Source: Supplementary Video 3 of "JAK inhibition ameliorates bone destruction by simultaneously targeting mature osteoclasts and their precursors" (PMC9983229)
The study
The authors inject lipopolysaccharide (LPS) over the skull bone of mice to cause inflammatory bone destruction, and use intravital multiphoton microscopy to film bone-resorbing osteoclasts and their precursors in living mice under drug treatment.

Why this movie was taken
It belongs to the part testing whether the chemokine receptor CCR1 plays a role in the behaviour of osteoclast precursors in inflamed bone. Both panels show skull bone tissue of CX3CR1-EGFP mice five days after LPS. Left: vehicle. Right: CCR1 antagonist (J-113863, injected intraperitoneally once daily for 5 days). Green is EGFP in CX3CR1-expressing monocyte-type cells, which the authors treat as osteoclast precursors; bone is not shown in a separate colour. Each panel is a single visual field followed over time. The methods give image stacks in 3 µm steps, one every 30 s; the printed clock runs from 0:00:00 to 0:10:00 (10 min). Scale bar 30 µm.

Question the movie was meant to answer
Does the movement of EGFP-positive cells differ between vehicle and CCR1 antagonist treatment, and if so, how?

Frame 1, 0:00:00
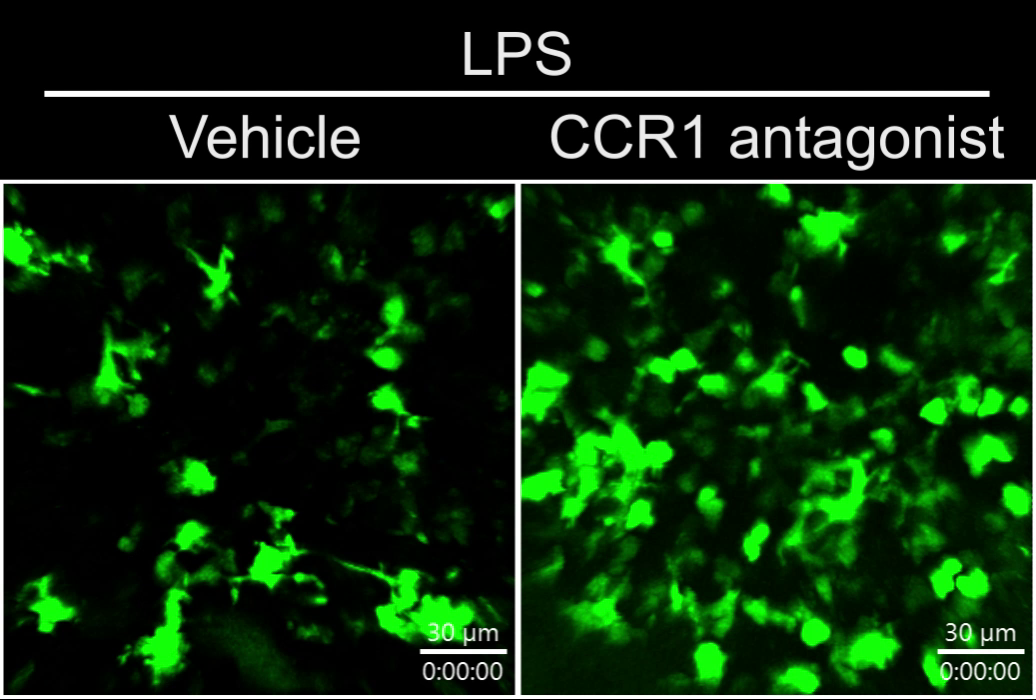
Five days after LPS, the skull bone tissue holds many CX3CR1-expressing monocyte-lineage cells, the pool that can supply osteoclasts. From other work, LPS acts through TLR4 to make resident and recruited cells release TNF, IL-1, RANKL and chemokines. Monocytes leave the blood, crawl toward bone, and under M-CSF and RANKL fuse into bone-resorbing osteoclasts. CCR1 is a G-protein-coupled receptor for chemokines such as CCL3 and CCL5, and its signalling can polarise actin and drive crawling. J-113863 blocks it, so the test is whether these precursors need CCR1 input to keep moving within inflamed tissue.

EGFP reports CX3CR1 promoter activity, not CCR1 or osteoclast identity. In the vehicle field, scattered cells are mostly irregular or branched, some with long thin processes. In the antagonist field, EGFP-positive cells are denser, and many are compact and rounded, about 10 µm across, beside branched cells and clusters. The compact cells are probably monocyte-like and the branched ones more macrophage- or dendritic-like. Rounding could mean lost polarity, but a single still cannot show speed, and the difference in density may reflect the site chosen rather than the drug. Clusters may be neighbours in contact; fusion cannot be judged here.

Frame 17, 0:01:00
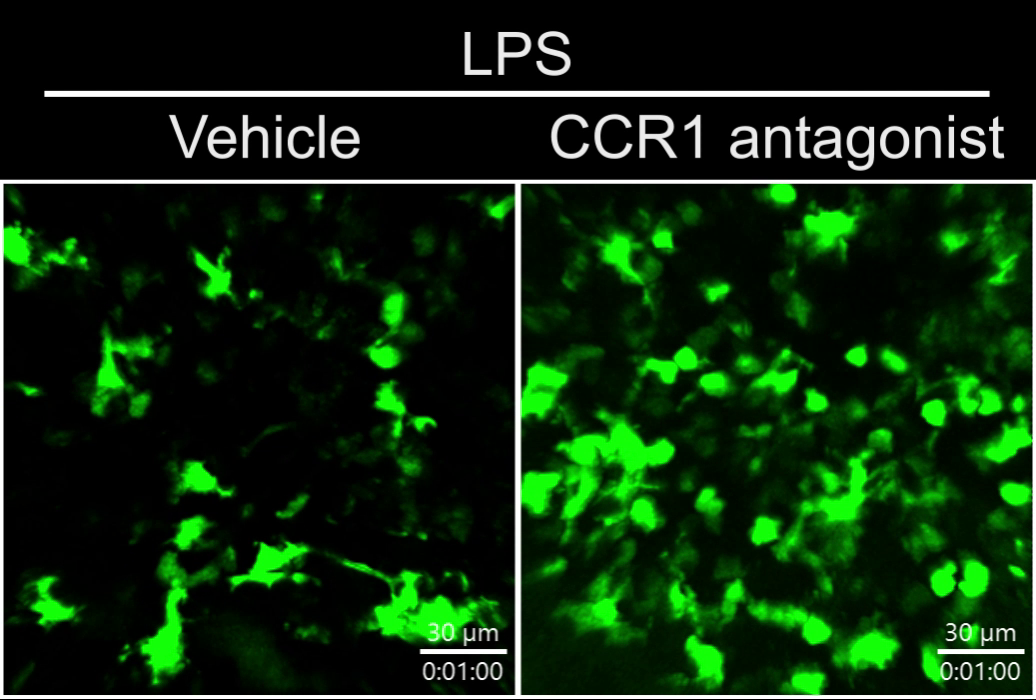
Precursors in both conditions remodel their shape within a minute, so five days of CCR1 antagonist has not shut down their actin machinery. In the vehicle field, most large cells keep their bodies in place while their edges change: the upper branched cell draws in fine processes, a mid-field cell pushes out a pointed protrusion, and the cell below it flattens and loses its upper lobes. This looks more like local probing than travel, probably through Rac- and Arp2/3-driven protrusion balanced by myosin retraction.

In the antagonist field, one large irregular cell stretches out and then shifts roughly 8 µm, as a crawling leukocyte would. A compact cell shortens from elongated to blocky while moving nearly 5 µm, and a dim cell above the branched cell advances about as far. Many neighbours, including a touching pair, barely move. Compact shape therefore does not mean lost polarity, which weakens my earlier suggestion. Other receptors, such as CCR2, CCR5 or CX3CR1 itself, could still drive crawling. One minute is too short to compare speeds, and cells that brighten or fade may be crossing the focal depth.

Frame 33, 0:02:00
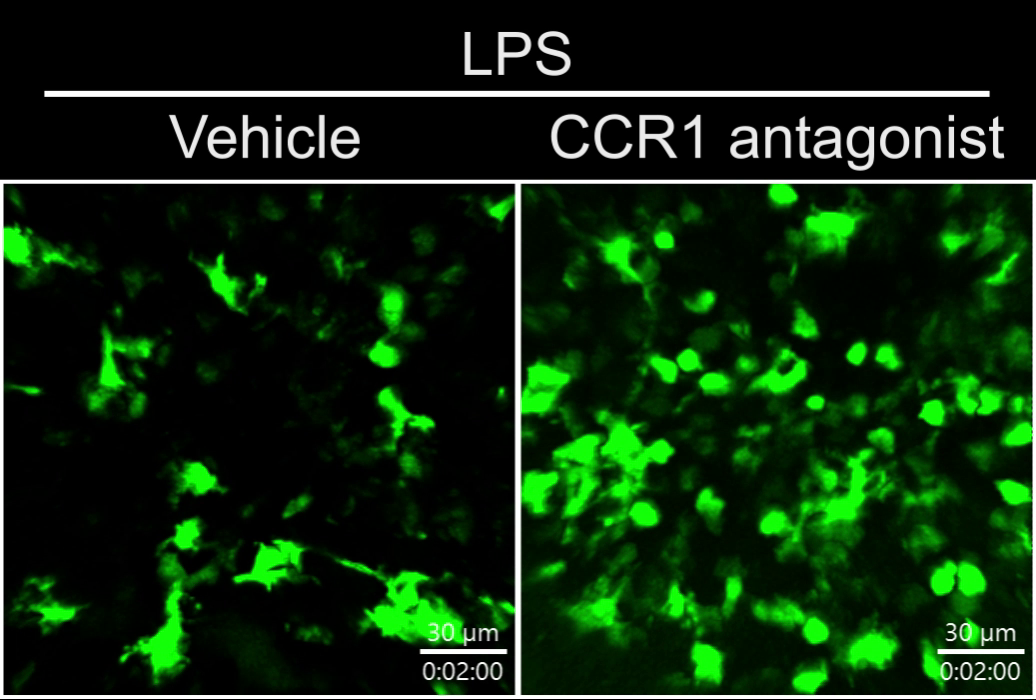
CX3CR1-expressing precursors keep probing and crawling over this minute, and neither condition is still. In the vehicle field, the upper branched cell shifts about 4 µm and, in the second half of the minute, becomes linked by a thin hooked process to a small bright body some 10 µm away, probably its own process coming fully into focus. The mid-field cell withdraws most of the pointed protrusion it had just made, so that protrusion was a brief probe and not the start of travel. Actin-driven extension probably alternates with myosin-driven retraction as these cells sample their surroundings.

Under the CCR1 antagonist, one compact cell bends into a crescent while moving about 6 µm, and the dim cell above the branched cell advances another 6 µm in the same direction as before, which is crawling and not probing. Another moves about 3 µm up to the large branched cell's process, but contact in one plane does not show adhesion or fusion. A branched cell widens a loop around a dark gap, perhaps wrapping an unlabelled neighbour. The touching pair stays put. Motility under the antagonist is thus uneven from cell to cell, not abolished; a compact cell that shrinks may simply be leaving the focal depth.

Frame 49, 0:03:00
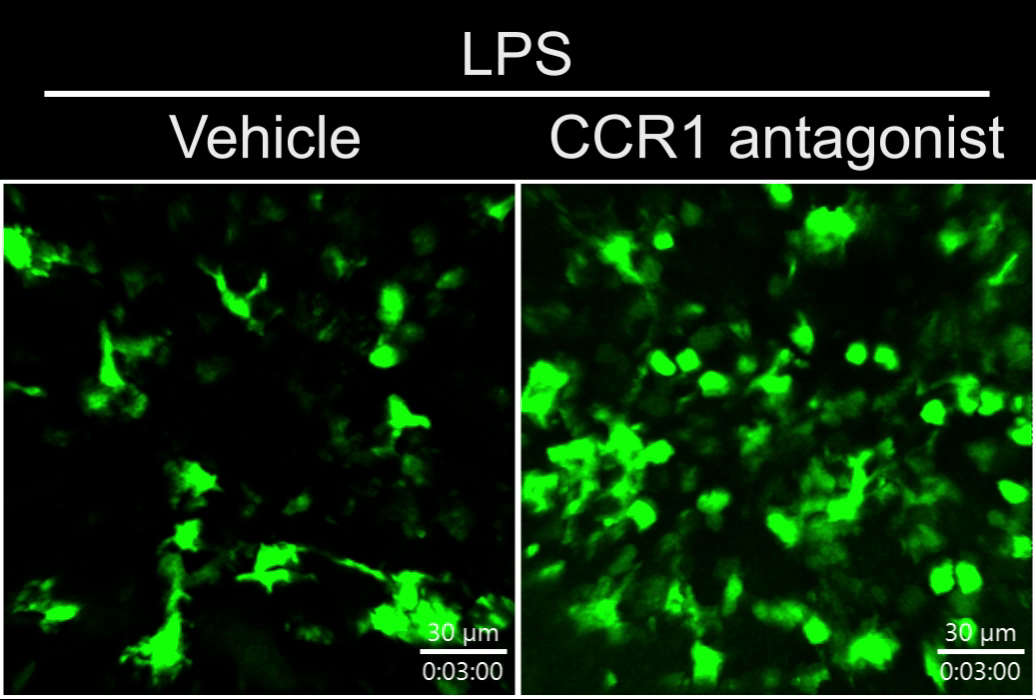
Contacts and shapes among these precursors turn over within a minute, and CCR1 block has not stopped that. In the vehicle field, the upper branched cell makes its fastest move so far: its body shifts about 7 µm away from its starting side and thins into a V with two long arms. The hooked process has become one of those arms, so it is probably part of slow repositioning. The end cell in a row of three draws its upper lobe into a compact wedge, while most others stay anchored.

Under the antagonist, the compact cell at the large branched cell's process stretches and shifts about 3 µm. The process alongside it is remodelled and a gap opens between the two bodies, so the contact looks like a brief touch, not fusion. The looped cell loses one arm and its ring opens, which weakens my wrapping idea; exploratory folding fits better. The crescent cell and a small round cell fade away, probably crossing the focal depth. The dim cell that has been crawling toward the looped cell brightens as it advances about 3 µm more, so it may be both travelling and rising into focus. The touching pair hardly moves, so motility remains uneven.

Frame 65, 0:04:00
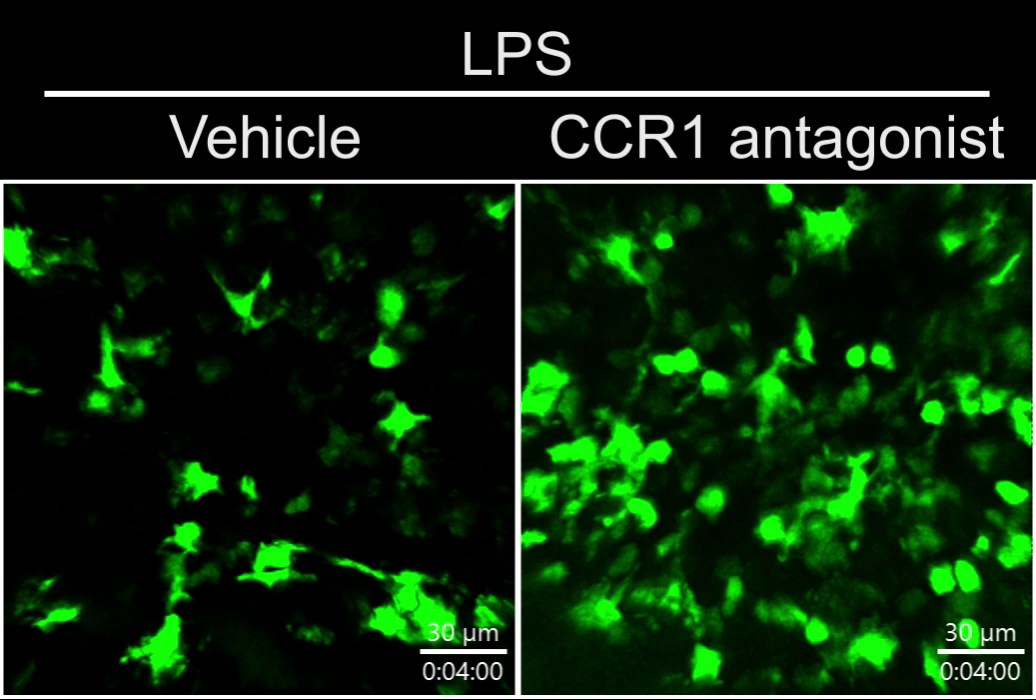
Precursors in both conditions alternate between spreading and compacting, and most gain little ground this minute. In the vehicle field, the wedge-shaped cell spreads into a star within half a minute, its body nearly in place, as several fronts compete without one winning. The upper branched cell fills in the base of its V, probably drawing cytoplasm in from its arms, while its body creeps about 4 µm further. A small cell appears beside an anchored neighbour, perhaps rising into focus.

Under the antagonist, a branched cell broadens within half a minute and reaches about 14 µm toward a dim neighbour, although that neighbour may simply overlap it. The cell that has been crawling toward it slows to about 2 µm and narrows into a spindle, its long axis along its path. Two separate compact cells close their gap, yet both outlines remain, so this shows contact, not fusion. The cell beside the large branched cell shifts about 3 µm, and a faint bridge now spans the gap, so my "brief touch" may be repeated contact. Protrusion clearly survives CCR1 block; whether migration speed changes needs tracking.

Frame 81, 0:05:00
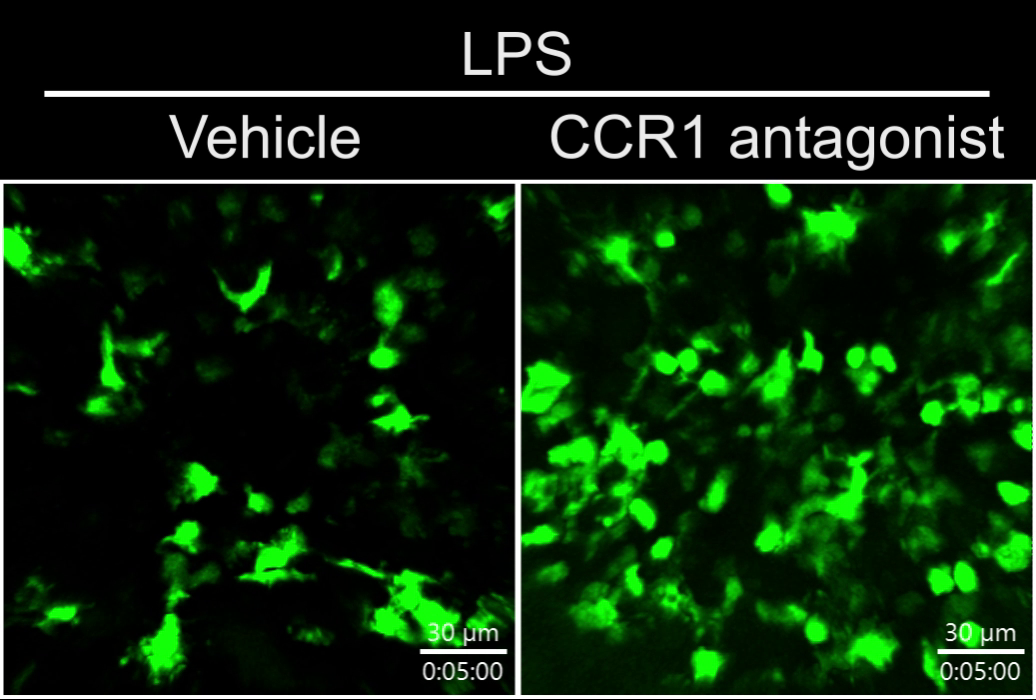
CX3CR1-expressing precursors keep redistributing their cytoplasm and remaking contacts, in both conditions. In the vehicle field, the upper branched cell becomes a crescent: one arm thickens while the base of its V pulls back a few micrometres, yet the body still drifts 2–3 µm sideways. The base thus probes back and forth while the whole cell slowly repositions. The star-shaped cell flattens and loses its upper arms, probably by myosin-driven retraction, and a small bright body grows beside it. A small cell nearer the middle moves about 6 µm.

Under the antagonist, the two compact cells that closed their gap draw apart again, so they touched without fusing. The spindle cell swells at its leading end and trails a narrow neck while advancing about 5 µm, as expected of a crawling cell with a contracting rear; its branched neighbour rounds up and then elongates. The large branched cell extends a clearer, arched process to its compact neighbour, which supports repeated contact. Two compact cells brighten low in the field and another beneath a bright pair, perhaps rising into focus, while the touching pair stays anchored. CCR1 block thus spares shape change, contact turnover and, in at least one cell, sustained crawling.

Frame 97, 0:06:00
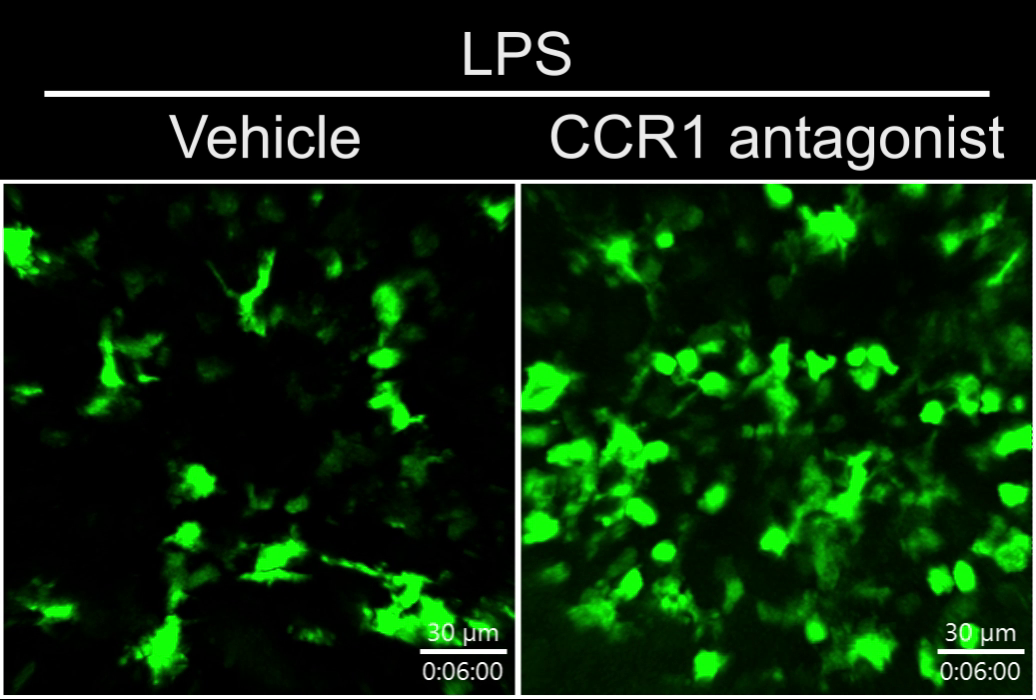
CX3CR1-expressing precursors keep reversing their protrusions in both conditions, and for most cells shape change outweighs travel. In the vehicle field, the base of the upper branched cell, which had pulled away from a dimmer body beside it, rejoins that body within the minute, while one arm thins to a thread. Cytoplasm may drain from the arm into a foot the cell had left behind, although two overlapping cells would look the same. The star-shaped cell joins the small body beside it in one S-shaped outline, and the small mid-field cell that had moved fades, probably leaving focus.

Under the antagonist, the narrow-necked crawling cell pulls its neck in within half a minute, becoming a star and then a three-lobed body, about 4 µm further along. Rear retraction followed by several competing fronts probably reflects myosin contraction and renewed actin assembly. Its branched neighbour lengthens, a different pair of compact cells closes its gap, one bending into a comma, and a cell at the edge of the view sends a broad front back into the tissue. The large branched cell's arched process persists. Most other compact bodies shift only 1–3 µm, so CCR1 block could still limit displacement, but this pattern alone cannot show it.

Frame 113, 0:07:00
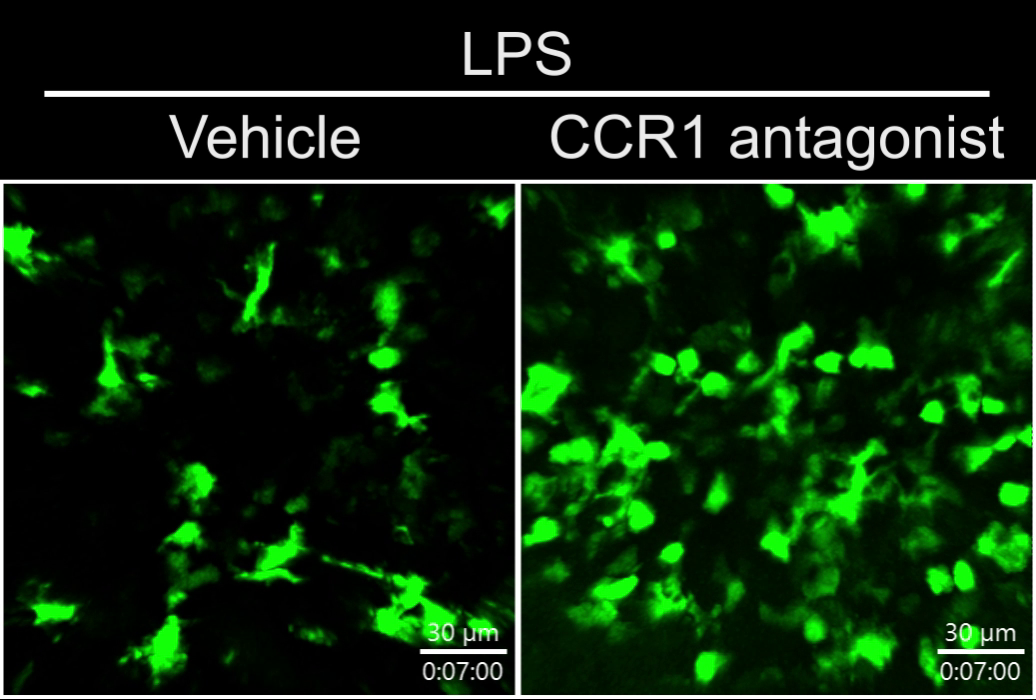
CX3CR1-expressing precursors can still build a long axis under CCR1 block. One branched cell stays nearly in place for half a minute, then its bright body stretches into a bent rod, its front advancing about 10 µm while a thin process that it already had stays behind. This may be one polarising cell or a body sliding off a neighbour's process. The dimmer body beneath it stays behind, so the lengthening I described earlier was probably partly a second, overlapping cell. The cell at the edge of the view likewise draws out a tapered front, about 6 µm further into the tissue. The three-lobed cell moves nearly 4 µm and retracts its lobes into a compact body, probably by myosin contraction. The comma-shaped cell draws in its tail and abuts its partner as one block; their border is now hard to see, but saturated signal could hide it, so fusion is not shown. The touching pair remains anchored.

In the vehicle field, most of the upper branched cell's cytoplasm now lies in a single rod, but its thread-like arm persists, so no axis has fully won. Polarisation thus occurs in both conditions.

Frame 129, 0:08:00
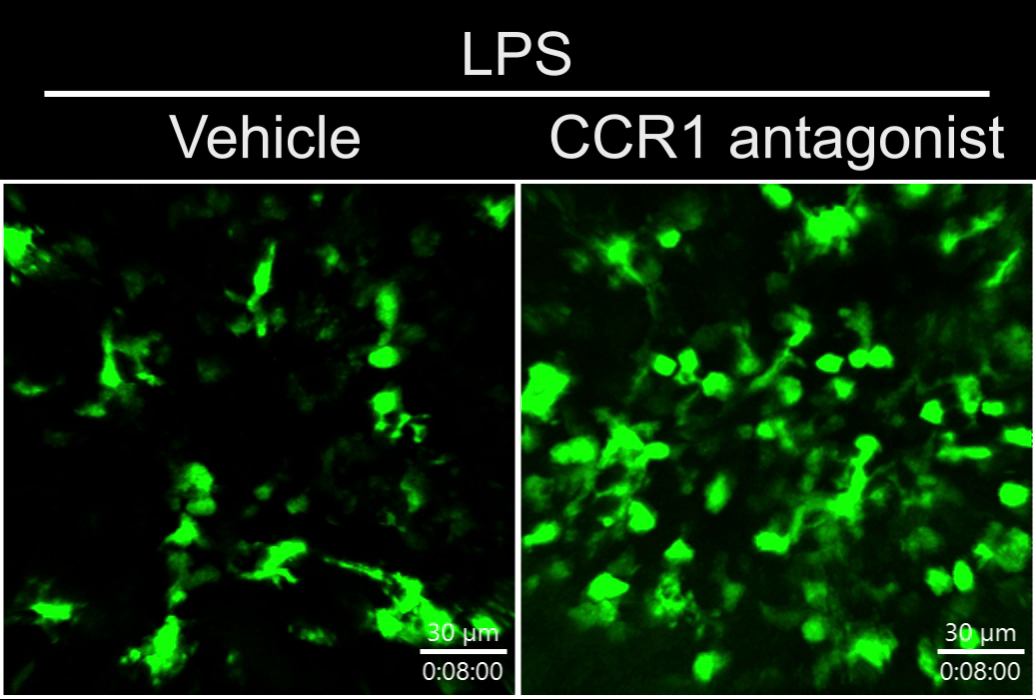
Some precursors under the CCR1 antagonist turn a new axis into travel, while others only reshape. The bent rod narrows to a thin waist within half a minute; its bright front creeps about 3 µm on and the thin process behind it stays where it was, so the front is probably a separate body leaving that process. The tapered cell draws away from its edge neighbour as a thin rod and moves about 5 µm in half a minute. Low in the field, one compact cell shifts about 3 µm and another about 2 µm, while the formerly three-lobed cell stops. A new compact cell appears near it, perhaps rising into focus. The large branched cell gathers a forked tip into a knob and keeps its arched process to the compact neighbour, again favouring lasting contact. The two abutting compact cells show separate outlines again, so they had not fused.

In the vehicle field, the upper rod thins at one end and parts from the dimmer bodies beside it, and its thread-like arm remains. The former star-shaped cell splits one process into several fine branches. Branching here is somewhat finer than among the compact cells under CCR1 block, but that may reflect the mix of cell types.

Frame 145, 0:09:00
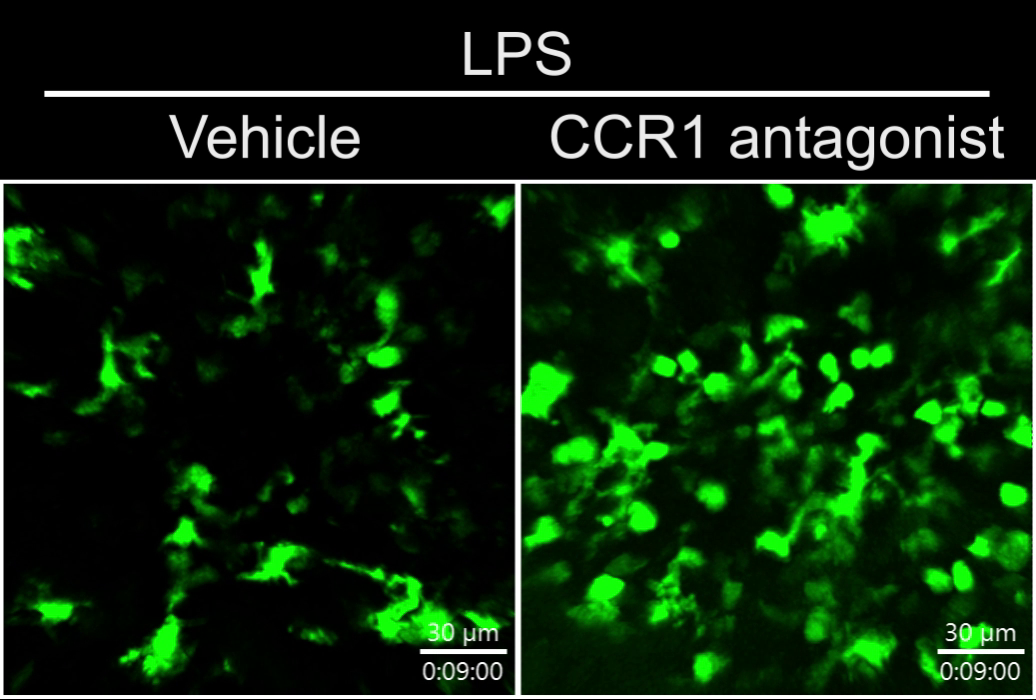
Precursors under CCR1 block can still move several micrometres in a minute, but unevenly. The thin rod-shaped cell shows two bodies at mid-interval, then gives way to an irregular body about 10 µm further from the edge cell it left, against a neighbouring cluster. This is probably one cell shortening and crawling onward, though a second cell rising into focus could contribute. The front of the bent rod rounds into a cap, separates from the thin process and moves about 6 µm away, which supports two overlapping cells. One compact cell turns its long axis while its lower neighbour brightens, elongates and shifts about 4 µm. The touching pair stays anchored, and the large branched cell keeps its process to its compact neighbour.

In the vehicle field, the upper cell's thread-like arm fades and its body thickens, probably as it draws the arm in. The finely branched cell loses one twig and keeps the rest. The thin link between the two upper cells of the row of three persists, and a small body newly visible beside them lies near its side branch. Vehicle bodies largely stay put, so these frames show no clear loss of motility with the antagonist.

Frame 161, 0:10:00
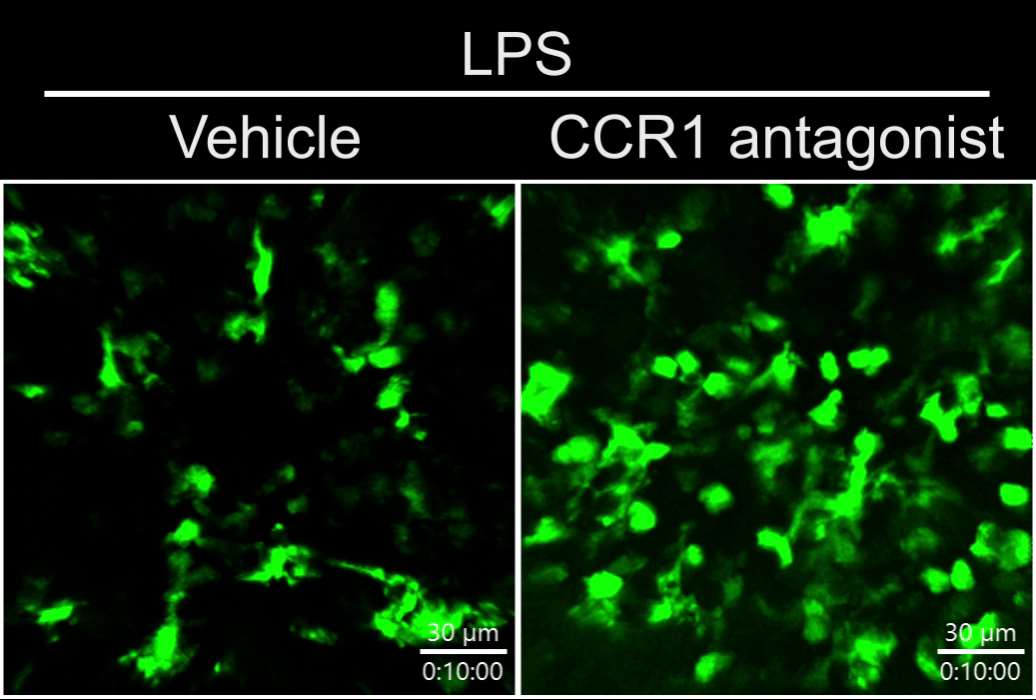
CX3CR1-expressing precursors keep crawling and reshaping to the end, so motility persists under the CCR1 antagonist. The lower of the paired compact cells shifts about 5 µm and tapers at one end, while its upper partner becomes briefly angular, then oval, in place. The cap that left the bent rod moves another 6 µm and dims. Another cell rounds up, then comes against the thin process the cap left behind as a wedge, perhaps only overlapping it. Two cells near the neighbouring cluster abut and then form one Y-shaped outline, but a border hidden by bright signal could mimic fusion. The compact cell at the arched process pushes out a lobe without losing that link.

In the vehicle field, the upper cell stretches into a spindle and the former star-shaped cell narrows, keeping small twigs. The link within the row of three persists, and the small body beside it comes up against the middle cell, yet most bodies stay put.

By eye, displacement is at least as evident with CCR1 blocked as with vehicle. Other chemokine receptors could sustain it, or CCR1 signalling could normally favour retention; the differing cell mix means only tracking matched cells can decide.

